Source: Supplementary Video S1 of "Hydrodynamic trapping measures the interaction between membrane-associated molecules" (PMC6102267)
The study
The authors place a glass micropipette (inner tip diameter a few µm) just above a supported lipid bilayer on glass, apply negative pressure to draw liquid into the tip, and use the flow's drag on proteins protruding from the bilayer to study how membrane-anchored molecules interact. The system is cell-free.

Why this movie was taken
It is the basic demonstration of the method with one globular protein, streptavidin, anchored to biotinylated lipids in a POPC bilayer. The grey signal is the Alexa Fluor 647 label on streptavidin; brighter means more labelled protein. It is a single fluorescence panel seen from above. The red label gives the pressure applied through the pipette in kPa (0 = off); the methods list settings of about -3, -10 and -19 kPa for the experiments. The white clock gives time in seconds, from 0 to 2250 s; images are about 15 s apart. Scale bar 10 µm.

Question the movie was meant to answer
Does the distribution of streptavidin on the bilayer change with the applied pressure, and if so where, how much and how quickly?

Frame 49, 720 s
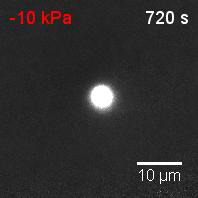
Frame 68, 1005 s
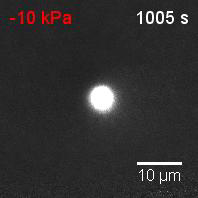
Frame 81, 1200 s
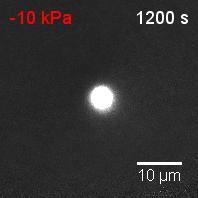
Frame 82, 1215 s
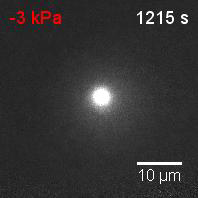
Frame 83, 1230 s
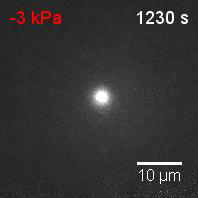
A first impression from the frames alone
One side of the patch stays below its resting density after the patch has stopped growing. Seen: from about 720 s to 1200 s a skirt of extra streptavidin persists on one side, while the opposite side stays about a tenth below rest, although the disc has almost stopped widening. Inference: this does not fit a purely inward, symmetric trap. Once net flux is zero, a dilute layer in such a trap should be at or above its far density everywhere, so a lasting deficit needs something more. Options are a sideways drift across the tip region that depletes upstream and enriches downstream, a drag field that keeps protein circulating, a slow sink into the pipette, or an optical offset from the pipette. The 1215 s halo is also stronger on the richer side. The notes suggest a tilted pipette but do not draw out that the patch could be a steady state with continuing net currents rather than a true balance at every point.

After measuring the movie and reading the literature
Lopsided protein halo persists around a suction trap
When suction gathers membrane proteins under a pipette tip, the surrounding thin layer settles into a lasting lopsided pattern, about a tenth too sparse on one side and too rich on the other, which suggests, but does not prove, that proteins keep moving through the trap instead of coming to rest.

What is not tested comes first. No molecule was tracked, the pipette was not rotated, no static dye was imaged. Continuing movement of protein is inferred. The main-movie evidence is one trap; the repeat is one protein of two in S3.

Streptavidin gathered at -10 kPa forms a bright disc. The reader saw the dilute layer stay thin on one side after growth stopped. That is correct. In the last 13 frames the upper-left side sits at 0.89-0.92 of rest from 5 to 17 um, the lower-right at 1.05-1.25, and fits on the poor side level off at 0.89-0.92. Two to three points of the outer deficit are ordinary incomplete refill.

The pattern is simple: one rich side, one poor side, size falling as 1/r from 5.5 to 18 um (exponent -0.99 [-1.03,-0.95]). It is weak at -3 kPa (exponent -0.82), several times stronger at -10, weak again at -3, and small but not zero at 0.

It behaves like protein density, not light. It builds over minutes. When pressure is stepped down, the inner part drops at once, while the part beyond 12 um is still at full strength in the next frame and then fades. Glare or shading cannot do that.

A trap at true balance should leave no such tail. In simulations, an off-centre trap and a uniform drift did not match. A circulating drag within a few um of the tip, scaled with pressure, gave the nearly flat 1/r law, about the right pressure ratio, the step-down memory and the sign of the patch shift. It did not give everything: the real dipole builds more slowly than the model at every diffusion constant that kept the right radial shape, and only half of the patch shift reversed. The cause may be as ordinary as a tilted or uneven tip.

In S3, CD2 shows a similar outer dipole, in another direction, growing nearly with -10, -15 and -20 kPa, though only the outer rings follow 1/r. CD45 in the same trap shows none; it is dim and still depleted, but this counts against a push on every protein. S2 is not usable.

The paper labels the plateau equilibrium and averages over angle, which hides the pattern. It is not in any figure or in the supplement seen. Ten searches found no report, but the original trapping papers were out of reach and the physics kind is probably known. The paper's radially averaged curves are probably little affected (inference). Decisive test: rotate the pipette and see whether the poor side turns with it, and track sparse single streptavidin molecules.

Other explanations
- Uniform drift of liquid, bilayer or stage, 10%. In a larger 160 um half-width box it still gives an amplitude falling with radius (1.30 to 0.55), a wrong outer sign at 660 s and an inner rise at 1215 s, all unlike the data. The ideal-gas trap weakens the test.
- Incomplete refilling or uneven surroundings, 10%. For: ring mean 0.97, build-up slower than my model, a residual dipole at 0 kPa. Against: NW fits level off below rest, SE above it, and the pattern reverses with pressure.
- Optical glare or pipette shading, 5%. Glare should follow patch brightness at once and cannot make a deficit; the outer dipole was unchanged at 1215 s with the patch shrunken. Shading should be there at 0 kPa; only a small residual is. Direction differs in S3.
- Off-centre but potential trap, or wrong centre, 4%. Simulated 1 um offset vanishes beyond about 8 um; centre choice does not remove the dipole.
- Slow one-sided sink into the pipette, 4%. Should keep the ring mean low; it recovers to 0.97-1.16.
- Uneven bleaching or illumination, 2%. Should not reverse with pressure.
- Pipette moving over the bilayer, 1%. Patch moves about 0.001 um/s, far too slow (inference).
- Something else, 4%.

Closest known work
- PMC6102267 (opened, nearest): same movie and method. It reports radially averaged accumulation, treated as equilibrium. Left as new: the lasting one-sided deficit, its 1/r shape and its pressure dependence.
- PMC6023006 (opened by keyword only): lipid-bilayer diffusion review; keywords matched only its reference list (Jönsson, Gunnarsson and Höök 2011, flow accumulation of membrane proteins). Nothing on trap asymmetry.
- PMC7367348 (title and opening only): asymmetric wedges in an active bath, simulation; no membrane or pipette.
- From memory, not found or opened: theory that a local drive in a 2D diffusive system gives a 1/r dipole tail, and circulating beads in non-conservative optical traps. Leads only. The physics kind is probably known. The original hydrodynamic trapping papers (refs 2, 3) were not reachable, so a mention there is not excluded.

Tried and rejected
Uniform drift, constant or scaled with pressure, small and large box. An 8 um one-way push: amplitude rises with radius, unlike data; an 8 um circulating push fits about as well as 4 um. Other diffusion constants, 0.6 and 3 um2/s: neither fixes the timing. Potential trap 1 um off-centre. Centre choice. Camera-fixed shading (0 kPa frames). S2 as a repeat. First estimate that a small uniform drift gives a dipole proportional to trapped number: failed in simulation.

